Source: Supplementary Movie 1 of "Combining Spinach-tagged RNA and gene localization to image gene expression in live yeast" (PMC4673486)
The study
The authors insert one copy of the Spinach RNA aptamer between the coding region and the 3′-UTR of chosen genes in budding yeast (Saccharomyces cerevisiae). Spinach fluoresces green when it binds the dye DFHBI, present in the medium. They test whether this lets them follow mRNA in living cells.

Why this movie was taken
It is the fast-imaging test on STL1, a gene that responds to osmotic shock. Cells carry Spinach-tagged STL1 (green) and Nup159-mCherry, a nuclear pore protein marking the nuclear periphery (red); the colours are inferred from the frames. Cells were treated with 0.4 M NaCl; recording began about 2 min later to avoid side effects of cell shrinkage. Spinning-disk confocal, a single plane, one merged panel, enlarged threefold. The caption states one frame per second for 10 min, but the file has 255 frames and its clock (apparently min:s) runs from 00:00 to 10:09, about 2.4 s per frame, so the exact interval is unsure. Scale bar 5 µm.

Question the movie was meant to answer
After osmotic shock, does the Spinach signal change over time, and where is it relative to the nuclear periphery?

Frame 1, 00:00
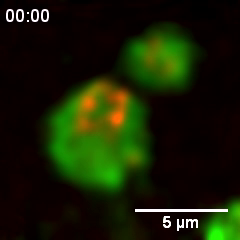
These budding yeast cells are about two minutes into hyperosmotic stress. Salt draws water out, and the cell must rebuild turgor by accumulating glycerol. From other work, the MAP kinase Hog1 accumulates in the nucleus, peaking about five minutes after 0.4 M NaCl (PMC3835318), and with the transcription factor Hot1 switches on STL1, which is almost silent beforehand. STL1 encodes a glycerol/proton symporter that imports glycerol. Its mRNA must leave through nuclear pores, where Nup159 on the cytoplasmic side anchors Dbp5, the helicase that helps release exported mRNA. Each Spinach-tagged transcript carries only one aptamer, so the experiment asks whether newly made message can be seen above background, and on which side of the envelope.

In the larger cell, Nup159 lies in uneven patches around a nucleus roughly 2.5 µm across, consistent with clustered pores in a single optical plane. The smaller neighbour shows only faint pore signal, so its nucleus is probably out of focus. Signal in the Spinach channel already fills the cytoplasm, strongest at the end farthest from the nucleus, and is only slightly weaker inside the pore ring, with no distinct focus that would suggest a transcription site. A haze that pervades both compartments fits unbound or nonspecifically bound DFHBI and autofluorescence better than STL1 mRNA, but without a pre-shock or untagged cell the two cannot be separated.

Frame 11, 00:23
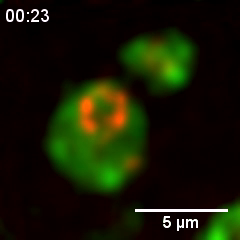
The larger cell shows no burst of new message yet. The diffuse Spinach-channel haze falls together in the nucleus and the cytoplasm, by roughly a fifth, while Nup159 does not fall. A loss shared by both compartments favours bleaching or photoconversion of the DFHBI signal over mRNA decay, though movement in depth could contribute. Timing matters too: at typical polymerase speeds, the roughly 1.7-kb coding region takes about a minute to transcribe, and Spinach lies beyond it, so transcripts initiated in these 23 seconds would probably still be dark.

As the background dims, a focus at the end far from the nucleus becomes distinct and persists from about 00:11. Several micrometres outside the pores, it cannot be a nuclear transcription site; it could be an mRNA-containing granule or an autofluorescent body. The smaller cell's bright focus, beside its faint pore signal, appears only at 00:23, so it needs confirmation. Nup159 outlines the nucleus more strongly than at the start, probably because the envelope has shifted in the optical plane rather than gained pores; the arc facing the cell centre remains thin.

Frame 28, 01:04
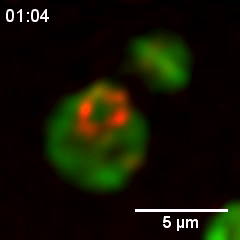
The larger cell still shows no induction of STL1 message, about three minutes after salt. The nucleus holds about as much Spinach-channel haze as the middle of the cytoplasm and fades with it, with no persistent focus inside the Nup159 ring. Hog1 is still approaching its nuclear peak at this dose in other work (PMC3835318), so this is probably the lag before enough finished message accumulates, although a single plane could miss a transcription site.

The cytoplasmic signal increasingly forms a rim, leaving a darker region between nucleus and far end by 01:04. That region is probably a vacuole, which excludes cytoplasmic RNA and dye. The focus at the far end stays in place while losing brightness, so it is not accumulating message; its outline varies between frames without a lasting change. The smaller cell's bright spot comes and goes between frames while the whole cell fades, so it is not evidence of a transcriptional burst. Nup159 clusters shift in brightness without a sustained trend.

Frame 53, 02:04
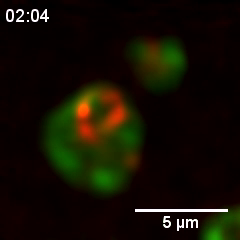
About four minutes after salt, the larger cell still gives no sign of an STL1 burst. Spinach-channel signal inside the Nup159 ring keeps falling in step with the cytoplasm, with no lasting focus there. Either transcripts remain too few for a single aptamer each, or the active gene lies outside this plane.

The far-end focus persists, though it is dimming slowly. It stays micrometres from the pores, and its steadiness fits an anchored or slow body better than freely diffusing single mRNAs. A nearby peripheral spot with signal in both channels also persists; it is probably autofluorescent or contains misplaced or degraded Nup159-mCherry, a warning that not every focus is RNA.

The dark region I read as a vacuole stays beside the nucleus, although its outline flickers between frames and the cytoplasm around it becomes patchier. Hyperosmotic shock fragments yeast vacuoles within 3 to 8 minutes in other work (PMC3562189), but no division of this compartment can be followed here. The Nup159 arc facing the cell centre remains thinner than the rest, as it has been from the start, probably because the envelope tilts there.

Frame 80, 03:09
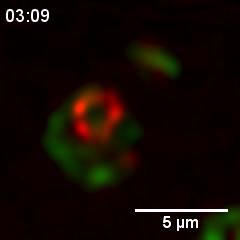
About five minutes after salt, the larger cell still shows no established STL1 induction. Spinach-channel signal inside the Nup159 ring falls to its lowest so far and drops slightly below the cytoplasm, which is also weaker at 03:09. Continued dye bleaching explains this common loss most simply, and it lowers the background against which any new message would have to appear.

The thin Nup159 arc facing the cell centre brightens and dims between frames without a lasting opening or closure, so it says little about pores being made or lost. The brightest pore cluster keeps its place on one flank of the nucleus, so the nucleus has not visibly turned. The far-end focus stays in place while fading, as expected of a long-lived body losing dye signal.

The peripheral two-channel spot loses Spinach-channel signal along with the cytoplasm but keeps most of its red-fluorescent Nup159-mCherry, so mislocalized or degraded Nup159-mCherry looks likelier than broad autofluorescence. The smaller cell continues to fade and its outline breaks up at low signal; its narrow shape at 03:09 is loss of detectable signal or focus rather than shrinkage.

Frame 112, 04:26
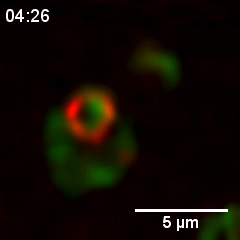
The larger cell now shows its first plausible STL1 message, from about five minutes after salt. At about 03:12 a Spinach focus appears inside the Nup159 ring, some 0.4 µm inside the pores facing the cell centre, and it stays there for more than half a minute. Nuclear signal rises by more than half while cytoplasmic signal keeps falling, so this is neither a general dye gain nor a focus change. The timing matches the nuclear peak of Hog1 at this dose in other work (PMC3835318), and nascent or newly released transcripts are the best guess.

The focus drifts slowly toward one flank of the nucleus through 04:14. Then, between 04:19 and 04:26, the brightest signal moves about 0.4 µm toward the pores facing the nearest cell end, while the Nup159 pattern stays put, so the nucleus has not turned in the plane. A mobile gene could do this, or transcripts could leave one site and gather at another. Other work finds that Hog1 keeps the STL1 gene at the nuclear periphery during this stress (PMC3682539), which fits a source near the envelope. Nearness to pores does not show export, and one plane cannot exclude an overlying body.

The far-end focus fades slowly without gaining message.

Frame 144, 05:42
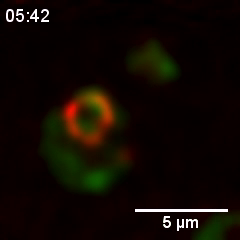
The larger cell's intranuclear Spinach signal now gathers under the pores at the near end of the cell and shifts outward against them. By about 04:29 it has completed its move across the nucleus and peaks roughly 0.3 µm inside the Nup159 line. Over the next minute and a half the peak creeps outward, reaching about 0.15 µm from that line by 05:24 to 05:42, while the middle of the nucleus empties. Signal along the arc holds its brightness, so message appears to be redistributed to the envelope rather than lost or built into a larger burst.

This order fits STL1 transcripts collecting at the inner side of the pores. A fixed cap of cytoplasm over a tilted envelope explains it less well, because this arc was dim before 04:20 and the cytoplasm has not gained signal; a body sliding past the nucleus in depth remains possible. The signal also spreads along the envelope toward the cell flank that carries the peripheral Nup159 spot.

The Nup159 ring keeps its pattern throughout. The far-end focus flickers without net gain, and the peripheral spot is now mainly Nup159-mCherry, favouring misplaced or degraded protein over RNA.

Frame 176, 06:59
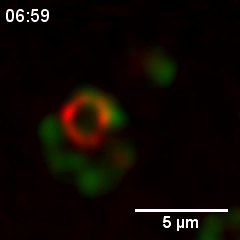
About eight to nine minutes after salt, the larger cell's Spinach signal passes from the inner side of the pore line to the outer side on one flank of the nucleus. Its peak there coincides with Nup159 between about 06:00 and 06:25, lies about 0.2 µm outside by 06:40, and about 0.35 µm outside at 06:59, as a distinct patch. The patch brightens while the interior continues to darken. At the near end of the cell the signal also moves outward, but only as far as the pores themselves.

This gradual inside-to-outside shift is what export of STL1 message would look like, and is the best evidence for it so far. The Nup159 ring stays the same size and its brightest cluster keeps its place, so nuclear turning in the plane does not explain it. Yet single mRNAs cross mammalian pores in about 12 to 180 milliseconds (PMC4276925), so a shift lasting minutes could only be a population changing its balance. A compact body sliding from over the nucleus to beside it would look similar in one plane. Exported message might linger on perinuclear ER, since STL1 encodes a membrane protein, but that is a guess.

The rest of the cytoplasm gains nothing.

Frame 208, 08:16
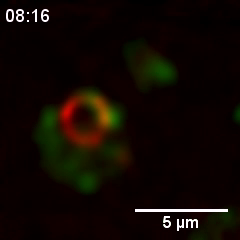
About nine to ten minutes after salt, the larger cell holds its Spinach patch just outside one sector of the nuclear envelope. Its centre stays about 0.35 µm beyond Nup159 and it slowly brightens, while the nuclear interior falls to its lowest level so far. The outward shift has therefore run its course here: most of the perinuclear signal now lies outside the pores, as expected if STL1 message has been exported and then held. A second, weaker arc still overlaps Nup159 toward the near end of the cell and moves no farther. That arc could be message at the pores, or thin cytoplasm blurred across them.

The patch changes outline between frames, stretching at 07:11 and again at 07:26, but it does not leave its place. A body attached to the envelope or the adjoining ER would behave this way. The rest of the cytoplasm gains no lasting signal, so exported message is not visibly spreading through the cell.

The dark compartment between the nucleus and the far end is now a constant feature, probably vacuole; its edges flicker but it does not open and close. The far-end focus stays in one place without gain.

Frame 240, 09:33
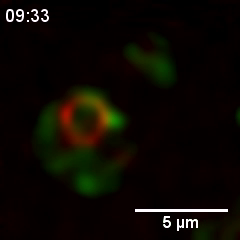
About ten to eleven and a half minutes after salt, the larger cell concentrates Spinach signal into a compact patch just outside one sector of its nuclear pores. The patch brightens by about a quarter, is most intense from about 08:57 to 09:21, and lies some 0.4 to 0.5 µm beyond Nup159. Bleaching can only reduce signal and the rest of the cytoplasm stays level, so something is being added or drawn together here. Locally held STL1 message is plausible, but a dye-binding or autofluorescent body that grows or moves into focus is too. In single-molecule FISH work STL1 mRNAs are counted in nucleus and cytoplasm alike (PMC6572782), and no general cytoplasmic rise appears here.

Inside the Nup159 ring, signal rises weakly around 08:50 and falls again. That could be further transcription or spill from the brightening patch, and no pulse can be followed across the pores. The weaker arc toward the near end of the cell stays on the pore line.

The dark compartment beside the nucleus persists, probably a vacuole. The far-end focus keeps its place and brightness, which makes the patch's gain stand out as local.

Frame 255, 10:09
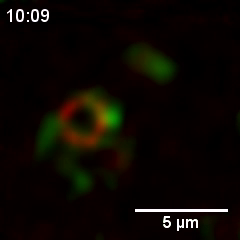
About twelve minutes after salt, the larger cell still holds its Spinach signal in a patch against one sector of its nuclear pores. The patch stretches along the envelope and weakens around 09:45 to 09:50, then is compact and bright again by 10:02 to 10:09. It never leaves this place, which suggests something tethered there, possibly STL1 message on perinuclear ER, though a dye-binding or autofluorescent body remains possible.

Signal inside the Nup159 ring varies from frame to frame and is dark at 10:09 while the patch remains. The patch therefore need not be blur from nuclear signal, yet no RNA is seen to cross. Elsewhere the cytoplasm is broken into patches around dark, probably vacuolar spaces, without a general gain, and the Nup159-mCherry signal has faded by nearly half since the start.

So Spinach signal does change after shock: in this cell it appears inside the nucleus, moves to the pores, and ends mostly outside the envelope. Calling it exported STL1 mRNA would need untagged and unshocked controls, or FISH.

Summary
Salt draws water from yeast, and Hog1 signalling (known from other work) switches on STL1, whose glycerol importer helps restore turgor. The message must be transcribed, then pass pores carrying Nup159 to reach ribosomes. Clock times run about two minutes behind the shock.

At 00:00 a diffuse haze in the Spinach channel fills the larger cell, nucleus included, and fades in both compartments through 03:09, so much of it is probably background. A focus then appears inside the Nup159 ring at about 03:12, under the pores facing the cell centre, while the cytoplasm keeps fading. Around 04:19 to 04:29 it moves across the nucleus to the pores at the near end of the cell. From there its peak creeps outward, from about 0.3 µm inside the Nup159 line to the line itself. On the adjoining flank it passes beyond the line between about 06:10 and 06:59. The resulting patch stays in place, brightens until about 09:20, and is still bright at 10:09. The rest of the cytoplasm levels off without a general gain. The smaller cell fades throughout and is hard to interpret.

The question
Partly. The Spinach-channel signal does change: the initial haze fades (00:00 to 03:09), a focus appears within the nuclear periphery (03:12 to 04:26), the signal moves out to the pores (04:38 to 06:21), then concentrates mainly just outside them (06:59 to 10:09). The Nup159 ring keeps its size and pattern, so these positions are fairly secure in the plane, although one plane cannot exclude overlap in depth.

The sequence fits transcription followed by export, but the movie does not prove it. Single mRNAs cross mammalian pores in under 0.2 s (PMC4276925), so a shift over minutes could only be a population trend, and a body sliding past the nucleus could mimic it. Two companion recordings, one wild type and one lacking Nup60, also show diffuse signal fading while patches persist at scattered sites, so a lasting patch alone does not identify message. Both are projections of many planes of cells under salt, not untagged or unshocked controls. Without those, the patch cannot be identified as STL1 mRNA.

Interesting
First, the nuclear focus moves from one side of the nucleus to the other in about ten seconds while the pores stay put. A mobile gene, released transcripts, or a second source could explain it. Hog1 keeps STL1 at the nuclear periphery during stress in other work (PMC3682539). The shift is clear; its cause is a guess. A labelled STL1 locus followed in three dimensions would tell.

Second, the patch settles beside one pore sector, opposite the brightest Nup159 cluster, and gains signal while its surroundings do not. STL1 message might be held on perinuclear ER, or exported through favoured pores. Its position and gain are clear, but its RNA identity is uncertain. Two-colour FISH with an ER marker would test it.

Third, a Nup159-mCherry spot persists at the cell edge from 00:00 to 10:09, about 3 µm from the nucleus, slowly fading. It could be misassembled pore protein or mCherry surviving in a degradative compartment. Its presence is fairly certain; its nature is a guess. A second nucleoporin and a vacuole marker would distinguish these, and unshocked cells would show whether stress matters.

